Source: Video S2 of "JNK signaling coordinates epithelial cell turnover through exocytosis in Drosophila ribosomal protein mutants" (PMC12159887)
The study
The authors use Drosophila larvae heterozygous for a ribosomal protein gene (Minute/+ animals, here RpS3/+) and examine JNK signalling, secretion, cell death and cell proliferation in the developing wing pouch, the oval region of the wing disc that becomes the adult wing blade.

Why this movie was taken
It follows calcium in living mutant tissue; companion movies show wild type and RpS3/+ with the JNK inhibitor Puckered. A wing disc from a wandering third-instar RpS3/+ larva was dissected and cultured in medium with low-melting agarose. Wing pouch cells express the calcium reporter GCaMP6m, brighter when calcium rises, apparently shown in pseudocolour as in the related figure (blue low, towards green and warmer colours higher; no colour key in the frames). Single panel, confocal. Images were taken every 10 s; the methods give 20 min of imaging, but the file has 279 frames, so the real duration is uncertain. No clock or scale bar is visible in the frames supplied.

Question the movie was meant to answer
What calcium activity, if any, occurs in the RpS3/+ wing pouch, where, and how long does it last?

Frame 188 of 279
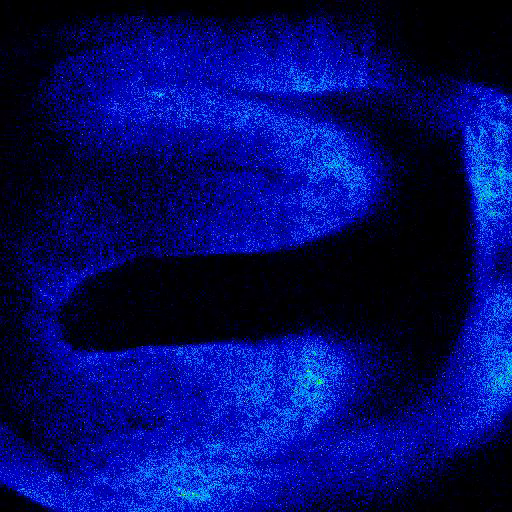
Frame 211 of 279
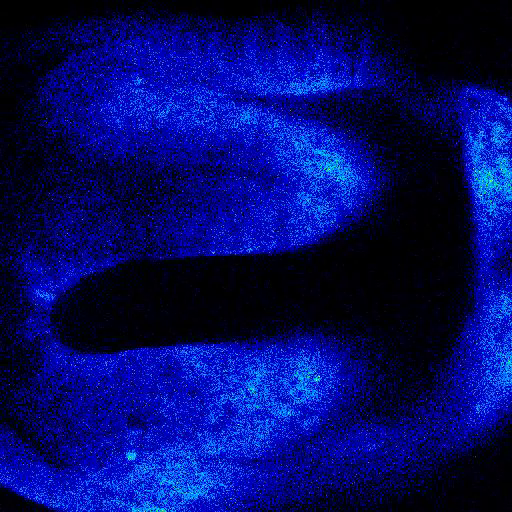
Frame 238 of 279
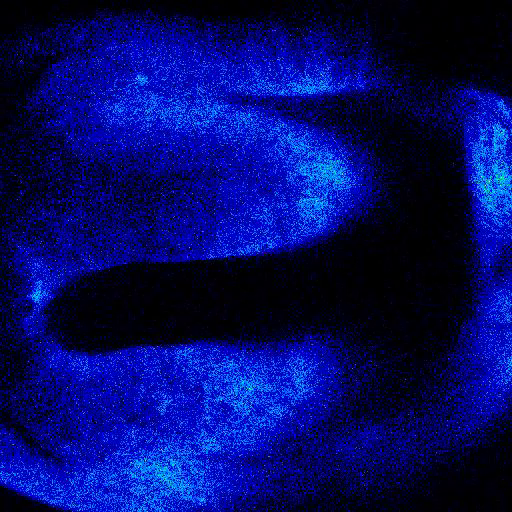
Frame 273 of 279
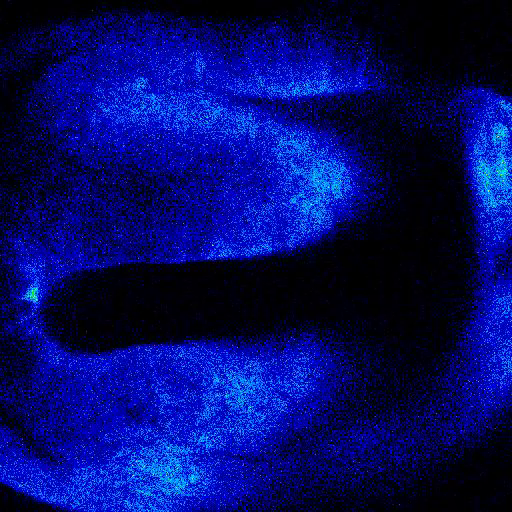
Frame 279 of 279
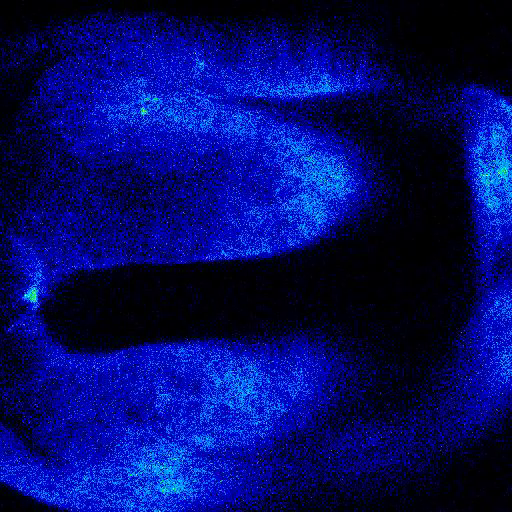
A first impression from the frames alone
Sustained, strengthening calcium rise at the advancing tip of the gap, with faint streaks converging on it. Frames: from about 191, a small group at the gap's closed end brightens, narrows to a compact spot and stays high to the end (nearly 14 min at 10 s per frame). Meanwhile the tip keeps extending into the tissue. Faint streaks appear to fan out from the spot (191-215, and again at 271-279), as if neighbouring cells point toward one focus. Other work: mechanical strain, wounding and dying cells can all raise calcium. Inference: this may be a stress focus where a fold deepens or an opening extends, or a dying cell being squeezed out within a rosette. The earlier notes describe the rise but not the converging streaks, which are close to the noise.

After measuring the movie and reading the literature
Slow brightening beside a gap, partly focus shift
In one mutant fly wing disc, one small patch beside the closed end of a gap gets brighter and stays bright, but most of the rise happens while the tissue moves through the optical plane, the converging streaks do not hold up, and long-lasting bright spots also occur in both control discs.

Whether this brightening is calcium, depth or cell death cannot be settled from the movie: there is no z-stack, reference marker or death dye in this disc. What can be counted is one spot in one RpS3/+ disc.

That spot, beside the closed end of the dark gap, does brighten. From frame 185, where it can be tracked directly, it rises from 183 to 485 display units and from 1.3 to 2.5 times its surroundings, peaking near frame 265. An earlier onset, near frame 162, rests on an extrapolated position. It is not noise or a splice.

Two parts of the description weaken. The streaks do not converge: alignment toward the spot is at or below that of random points. The gap end moves about 37 pixels, but its walls move 9 to 17 pixels too.

The main confound is a tissue-wide change. The lower lobe's edge retreats about 54 pixels between frames 129 and 249 while dark areas change on both sides, and the spot follows that retreat with r = -0.98. Fold corners are bright throughout both control films, so a bright structure entering the plane is a strong rival. Against it, the spot gains another 20-30% after the edge stops while its ring and the median tissue stay flat, and block-to-block changes are uncorrelated. In the other direction, the gap beside the spot still shrank about 3% and shifted slightly in that interval, and a few other places brightened as much.

Sustained spots occur in 2 of 2 controls: in wild type, at the tissue edge, high for about frames 241-300; in the Puc disc, raised for about 110 frames. So duration alone does not mark the mutant or a gap end. In the one SYTOX disc, 39 of 39 detected spots overlap the death dye, but they are steady, and bleed-through is not excluded.

The paper already reports persistent calcium cells in RpS3/+ and links them to dying cells. In what I read it does not mention this position, onset or gap. Published disc responses to stress are intercellular waves, unlike this fixed spot.

Verdict: a real local brightening in one disc, most likely an ordinary persistently bright cell group partly revealed by movement (about 45%), with a pure optical effect close behind (about 38%). Strain and rosette readings rest on position alone. A z-stack with a calcium-insensitive marker and SYTOX in the same disc would decide.

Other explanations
1. Optical-section or geometry effect with no calcium change: about 38%. For: r=-0.98 with lobe retreat, which starts about 33 frames before the spot's approximate onset; bright patches at fold corners throughout S1 and S3; slight residual movement of the gap after frame 247. Against: rise continues while ring and median tissue are flat; block-to-block changes unrelated, r=0.08. The deciding test, a z-stack or calcium-insensitive marker, cannot be run here.
2. Strain or wound calcium at a deepening fold or opening gap: about 10%. For: the tip moves as the spot brightens; mechanical stress triggers calcium in discs (PMC4980486). Against: published responses are intercellular waves; tip motion is mixed with whole-tissue movement; the spot keeps about 14-24 px from the gap; no force data.
3. Extruding dying cell inside a rosette: about 3%. Against: streak alignment at or below chance.
4. Other, including out-of-pouch cells or debris: about 4%; not tested.
Noise, splice or repeated frames: rejected.

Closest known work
Nearest, opened: PMC12159887 (the source). Same movie; it already reports persistent-calcium cells in RpS3/+ and ties them to SYTOX. Left as new: only that one spot beside a gap end brightens within the film, with its cause untested.
PMC4980486 (opened, passages): mechanical stress or injury gives slow InsP3R-mediated intercellular waves; here one fixed spot.
PMC5317010 (opened, passages): spikes, waves, oscillations in cultured discs, effects of fly extract (also used here), waves bounded by folds; no slow single-spot rise at a fold end in the passages read.
PMC8601605 (opened, passages): four calcium pattern classes; none is a sustained single spot.
PMC7842893 (opened, passages): death and turnover in Minute pouches; no calcium passage returned.
PMC6218478, PMC11961693 (not opened, search openings only): wing disc folding mechanics.

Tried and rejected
Streak convergence by structure tensor: no excess over random foci. Repeated frames and noise: rejected. First automatic gap-tip measure leaked to the image border (x=0); its replacement still leaks at two samples. Excess flicker as a sign of live calcium: spot SD 27 against 13-17 in dimmer tissue, but an S1 corner patch of similar brightness gives 25 and the S1 spot 50, so uninformative. Block-by-block coupling of spot and lobe edge: r=0.08, which neither supports nor refutes a shared focus cause. Spot positions before frame 185 here, and before onset in S1, are extrapolation or tracker output and do not identify the same cells.

